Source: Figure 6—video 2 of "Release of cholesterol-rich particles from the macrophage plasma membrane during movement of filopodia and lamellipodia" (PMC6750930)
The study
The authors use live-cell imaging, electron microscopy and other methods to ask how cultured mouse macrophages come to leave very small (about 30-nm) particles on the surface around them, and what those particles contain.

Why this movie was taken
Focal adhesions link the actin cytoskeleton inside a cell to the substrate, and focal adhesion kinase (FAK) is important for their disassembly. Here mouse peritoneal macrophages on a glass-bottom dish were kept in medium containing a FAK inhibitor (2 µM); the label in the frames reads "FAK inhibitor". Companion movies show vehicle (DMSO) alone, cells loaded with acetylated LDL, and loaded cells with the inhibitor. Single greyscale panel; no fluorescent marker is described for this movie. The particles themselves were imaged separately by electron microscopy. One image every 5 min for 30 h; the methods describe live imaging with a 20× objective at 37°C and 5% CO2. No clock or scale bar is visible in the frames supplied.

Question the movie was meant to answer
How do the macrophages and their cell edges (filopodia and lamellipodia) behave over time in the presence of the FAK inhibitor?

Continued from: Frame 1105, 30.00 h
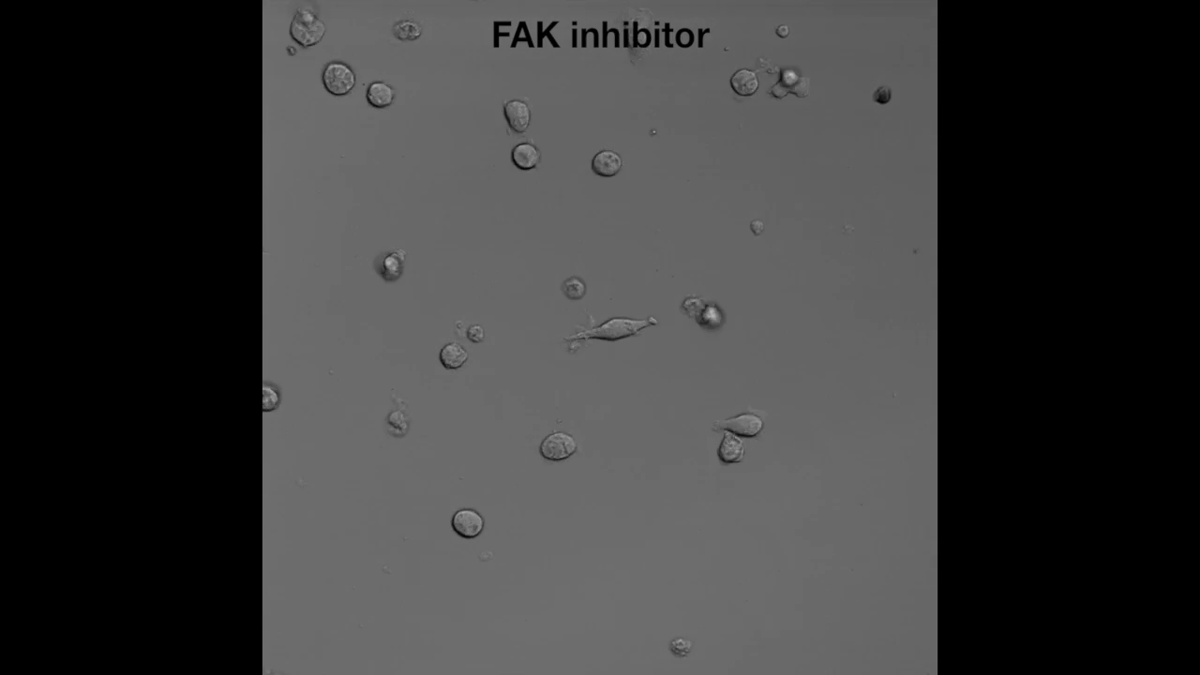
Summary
Macrophages crawl by coupling actin-driven protrusion to adhesions, while contraction pulls the body forward and adhesion disassembly frees the rear. In the inhibitor this cycle continued but was poorly coordinated. At 0.00–3.34 h, fan-shaped and slender cells crawled and rebuilt their polarity; some tails held for 40–60 minutes, then slid forward. Between 3.34 and 9.70 h contraction came to dominate, and most elongated cells became compact. From then on, edges extended and withdrew, often within minutes, with little travel. Three cells probably died: one blebbed from 10.38 h, shrank to a sphere and ruptured at 12.07 h; a blebby, poorly attached cell lost its refractility at 10.9–11.0 h; and a long-lumpy cell did so at about 13.4–13.5 h. The central cell, rounded at 9.70 and 12.15 h, began to polarize by 18.53 h, was a two-ended spindle by 23.53 h and crept slowly at 28.53 h. Its rear released and regrew repeatedly, with abrupt shortening near 28.3, 28.9 and 30.00 h. Adhesions, actin and FAK activity were not visualized, so the mechanism is inferred from cell shape.

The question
The movie answers this partly. Edges stay active in the inhibitor: broad lamellae appear at 0.00–3.34 h, ragged fringes at 12.15 h, and flat sheets as late as 30.00 h. Most are short-lived and move the body little after about 7 h. Compared with the companion vehicle movie, the clearest difference is shape: clearly elongated cells or clusters fall from about 35% of outlines at 0–3.4 h to 15% at 7–12 h here, but only from about 46% to 37% in vehicle, where many cells keep long processes. Late release is not specific to the inhibitor, because a vehicle-treated spindle held both tips nearly fixed from about 3 to 29 h. With one field of about 15 outlines per condition, already differing at the start, the comparison is suggestive only. Fine strands cannot be assigned confidently to filopodia rather than retraction fibres; those beside the central cell later moved with it, so some were probably still attached. The particles cannot be seen.

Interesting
1. Three granular remnants persist to 30.00 h, one beside a round macrophage and one touching a living partner for more than 16 h, with no completed engulfment. A granular, apparently dead cell also persists in the vehicle movie, so the drug need not be the cause; ruptured ghosts may be poor targets, or these cells poor eaters. Moderate confidence that the cells are dead, low on why they are not cleared; add annexin V, a membrane-impermeant dye and a phagosome marker, with and without inhibitor.

2. The central cell repolarizes after many hours of rounding. It may have adapted through Pyk2 or matrix deposition, or the inhibitor may have weakened; spontaneous cycling is also possible. The repolarization is clear, the cause a guess, in one cell. Measure phospho-FAK and phospho-Pyk2 over time, replenish the drug, and inhibit Pyk2.

3. A cell in the upper field, its body contracted and refractile, extends and withdraws thin flat sheets from 28.16 to 30.00 h without spreading or dying. Protrusion may be running against strong contraction, so that sheets form but are pulled back; some of the lobes could instead be blebs. Low confidence; image F-actin, myosin II and ezrin, and test ROCK inhibition.

